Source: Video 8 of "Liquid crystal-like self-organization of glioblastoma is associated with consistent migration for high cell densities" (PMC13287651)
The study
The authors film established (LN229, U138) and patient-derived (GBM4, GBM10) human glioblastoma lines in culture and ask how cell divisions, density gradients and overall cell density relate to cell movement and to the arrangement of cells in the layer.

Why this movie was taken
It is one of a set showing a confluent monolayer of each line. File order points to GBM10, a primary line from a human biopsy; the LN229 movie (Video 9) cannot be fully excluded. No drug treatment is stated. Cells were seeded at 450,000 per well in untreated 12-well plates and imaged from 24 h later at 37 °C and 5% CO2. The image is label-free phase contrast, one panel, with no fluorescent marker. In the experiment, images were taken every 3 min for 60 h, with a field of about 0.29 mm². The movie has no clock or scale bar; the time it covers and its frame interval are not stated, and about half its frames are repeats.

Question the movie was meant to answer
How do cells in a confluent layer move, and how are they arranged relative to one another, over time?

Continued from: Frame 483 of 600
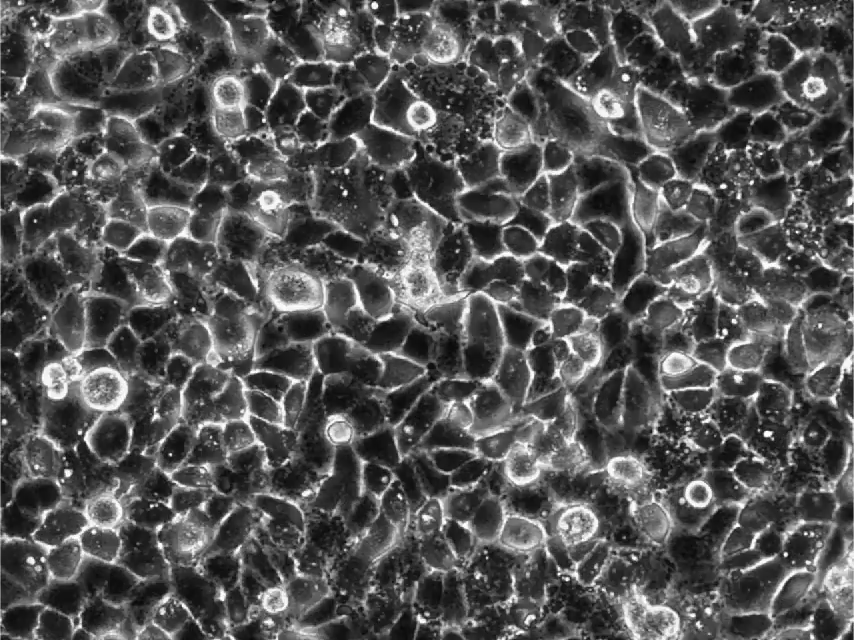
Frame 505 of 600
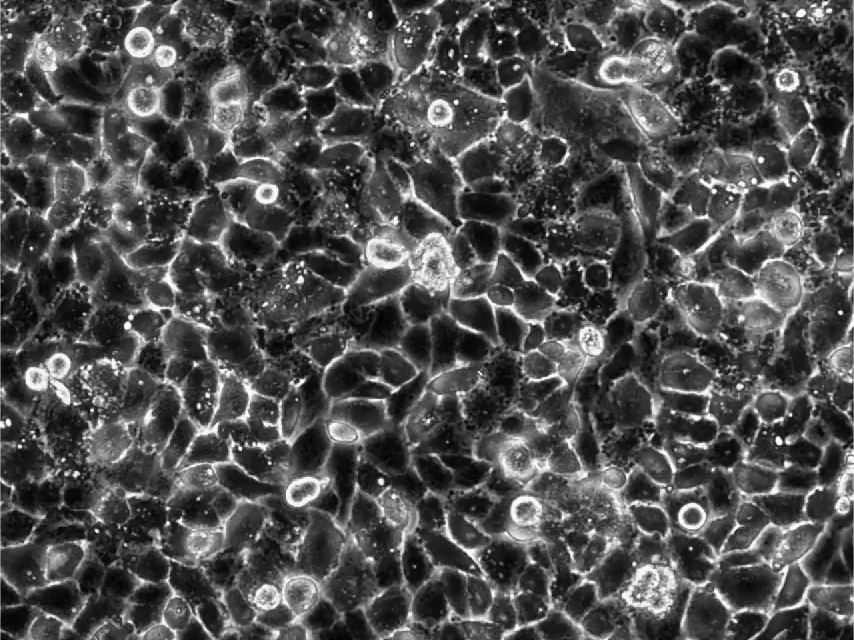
The sheet still makes ordinary daughters, while several outsized cells lose their rounded form without dividing. At upper left, a smooth sphere pinches into a pair that dims and flattens, as expected when furrowing finishes and adhesions re-form.

The far-left giant I thought was entering mitosis instead turns irregular, loses its bright edge and returns to a granular patch like the one it rose from, with no furrow. It has probably respread after a contraction or slipped out of mitosis, although collapse and death would look similar.

Near the centre, the spiky cell draws in its trailing arms and becomes a compact, densely blebbed mass, which favours death over a passing contraction. Beside it, a smooth sphere with a bar appears, becomes lobed, then ends as one oval, possibly a failed cleavage. The lower-right mass stays ragged but keeps changing shape, so degeneration is likely but unproven.

Left of centre, the domed cell flattens in place until only scattered granules mark it. The upper-middle cell domes and flattens again inside its old outline. Both show that the granular patches are phases of resident cells.

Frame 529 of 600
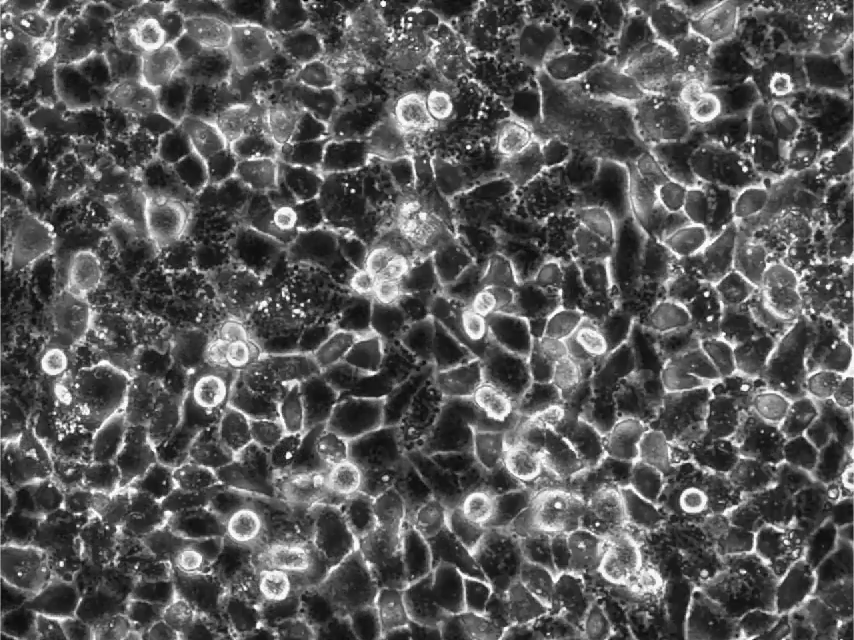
An outsized cell left of centre now repeats the pattern expected of multipolar division. It draws up from the flat layer into a large, smooth sphere, holds that shape, then abruptly becomes a cluster of at least three lobes, as if several furrows had cut it at once. Spindles are not visible and the lobes have not spread, so blebbing before death remains possible. A smaller sphere just below stays round, perhaps delayed in mitosis.

At far left, a granular cell domes at the giant's site, then flattens into a broad polygon. The giant has therefore probably respread rather than died, unless a neighbour moved in. Near the centre, the blebbed mass also dims and flattens, making its fate uncertain, while a lobed cluster forms beside it.

Just right of centre, one sphere becomes a two-lobed pair, probably dividing, while another turns ragged. The lower-right mass breaks into separate lobes, which fits degeneration, although it remains mechanically active.

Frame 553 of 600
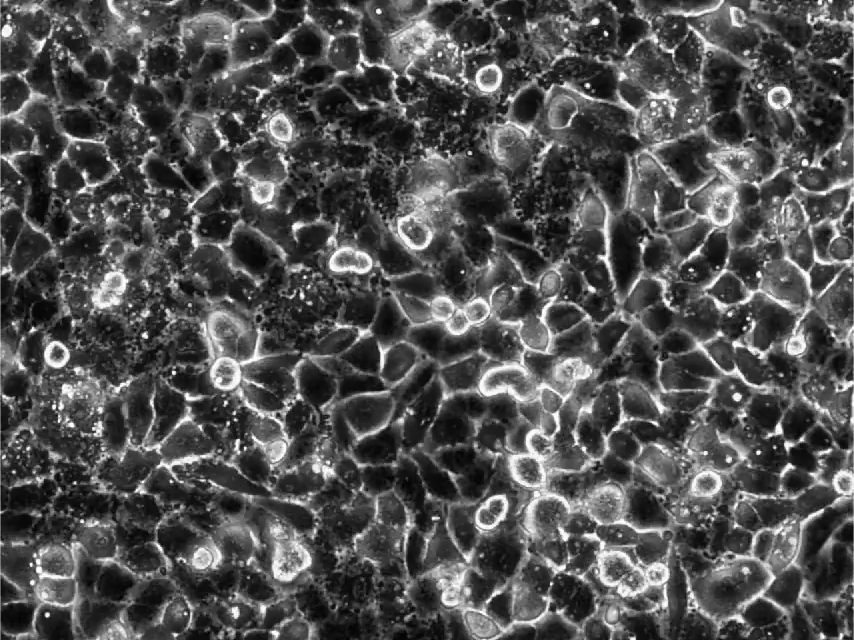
The outsized cells again contract strongly without clearly making separate daughters. The giant left of centre that I read as multipolar loses its lobes inside one outline and flattens, and a single domed cell sits there at the end, so furrow regression or violent blebbing now fits better than completed multipolar division. The far-left giant rounds into a full sphere, then collapses into a granular patch without a visible furrow, as it seemed to do before. That favours repeated contraction and respreading, perhaps through mitotic slippage, although death remains possible this time.

Ordinary division still works: at lower left, a small sphere forms, pinches and flattens into two adjoining cells. The pair just right of centre never spreads, so it is probably stalled or dead; a larger sphere appears against it, and three small spheres remain, suggesting the newcomer divided.

In the upper middle, two rounded cells ride over the resident granular cell while it domes, flattens smoothly and turns granular once more. A granular area near the centre likewise gives way to smooth cells.

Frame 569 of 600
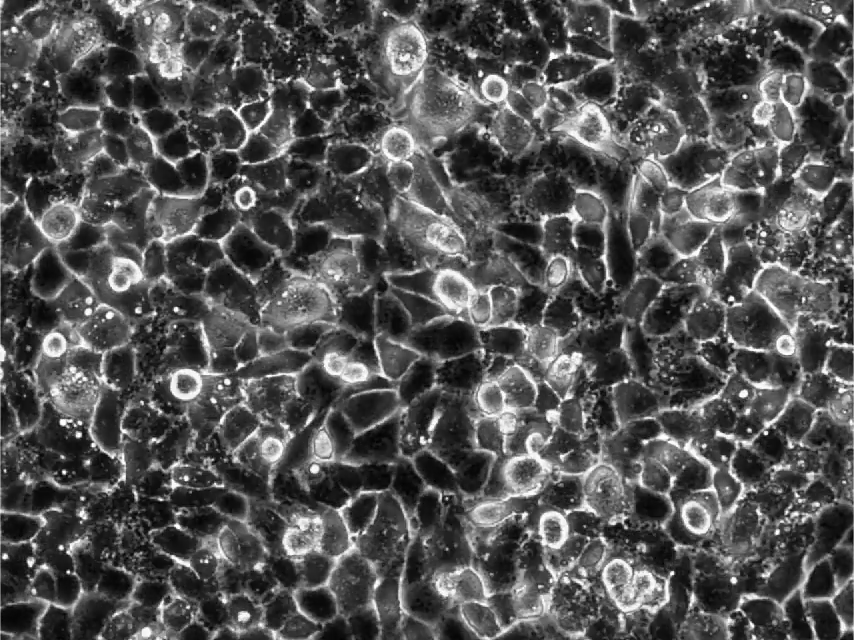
Ordinary-sized cells still enter and cleave in mitosis, while a neighbouring cell's cleavage reverses. Left of centre, a flat cell domes, becomes a smooth sphere with a metaphase-like bar, blebs heavily and emerges as a two-lobed pair. Cortical blebbing is known to accompany anaphase and cleavage, so it need not mean death here; the daughters have not yet spread. Just above, a pinched pair loses its notch, becomes a capsule and flattens as one body, favouring furrow regression and a binucleate cell.

I read the three touching spheres near the centre as a divided cell beside a dead or stalled pair, but they dim together and a single refractile oval later rises there, so partial respreading or regression is likely.

At upper left, a giant rounds, then abruptly breaks into lobes and ends ragged, leaving multipolar cleavage and death open. The sphere left of centre stays round throughout, so it is probably arrested or dead. Beside the dividing cell, a granule-rich giant passes from its flat, granular state to a smooth dome without leaving its site.

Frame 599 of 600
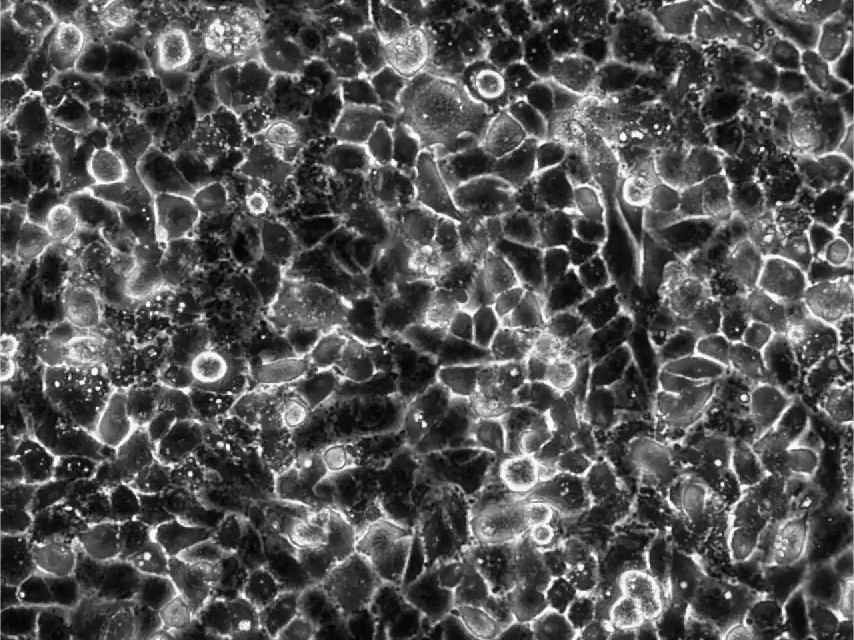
The layer ends denser than it began but still restless in place, with ordinary divisions running beside incomplete ones. Low and just right of centre, a refractile cell blebs, then resolves into two small spheres that persist unspread, consistent with recent cleavage. The two-lobed pair left of centre stays round for several views, becomes capsule-shaped and dims. Two small polygonal cells nearby could be its respread daughters, but furrow regression is also possible. At left, another lobed body loses its cleft, stays rounded, then flattens as one hazy cell, favouring failed cytokinesis. The lower-right mass blebs densely, then shows three smoother lobes; this weakens my degeneration reading and leaves multipolar cleavage open.

Left of centre, the domed giant flattens abruptly into its granular state and then smooths into a broad, flat cell; the upper-middle cell completes another cycle likewise. The persistent sphere left of centre never spreads, fitting arrest or death. Across the movie, cells have added to the crowd and reshaped repeatedly, but they have travelled little, and alignment remains local.

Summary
This glioblastoma sheet stays closed and restless but moves little: its cells divide, die and reshape more than they travel. The movie has no clock, so times are frame numbers. Over about 75 frames a typical cell region shifts roughly half a cell width, without sheet-wide drift, and cells that can be followed keep about four in five neighbours over 40 frames. Crawling probably uses actin protrusion, integrin adhesion and myosin contraction, none of which is visible here.

Automated outlines rise from about 330 to 435 across the movie, mostly before frame 400, and shrink by roughly a quarter, so proliferation outpaces loss. These counts are approximate. Ordinary cells round for about 8–15 frames, often bleb briefly, cleave and respread, for example in frames 313–349 and 463–483.

Outsized cells are present by frame 77 and conspicuous later. Some round up and break into lobes, which often draw back into one body. Others contract in cycles. The dark granular patch in the upper middle is best read as one such resident cell: it switches between a globule-filled state and a smooth dome about every 35 frames, with its outline largely kept, rather than baring substrate.

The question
The movie answers this fairly well. Cells in this confluent layer show little net migration; they jostle, divide and change shape in place, with limited neighbour exchange and no streams. In the LN229 movie, followed cells move about twice as far over the same number of frames, if the frame intervals match. Cells are packed mostly as polygons. Small groups of parallel, elongated cells appear in frame 1 and a few narrow cells late on, but no sheet-wide direction emerges, whereas the GBM4 monolayer movie shows much stronger common alignment. Frames 1, 251 and 599 show the arrangement best.

Speeds in real units need a confirmed time scale, and exact neighbour-exchange rates need better tracking, because automated tracks lose most cells by 40 frames. The movie cannot show whether density or division limits the movement.

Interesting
1. Some cleavages seem to reverse: pinched cells become capsules and flatten as one (frames 311–349, 415–445, 545–561). Furrow regression could generate polyploid giants. I am moderately confident, because overlap or turning pairs can mimic it. Labelled histone and membrane, followed through later divisions, would test this.

2. A giant rounds, erupts and resolves into three separate spheres (frames 399–407), but these draw back into one outline by about frame 411. Extra centrosomes could start multipolar cleavage that cannot be completed, keeping the cell multinucleate. Confidence is moderate for the three-way furrowing and for its reversal, and low for lobed giants elsewhere. Live tubulin, centrosome and membrane reporters would separate division from blebbing or death.

3. Single large cells cycle in place between a granular state and a smooth dome, most regularly in the upper middle (period about 35 frames) and also left of centre. The switch to granular can take one frame across the whole cell (frames 218–219) and the return about three (195–198). A slow oscillator of cortical contraction, with the globules being blebs or vesicles, is my guess. I am confident of the recurrence, fairly confident that it is one cell, and unsure of the cause. Membrane, myosin and calcium reporters would test this.

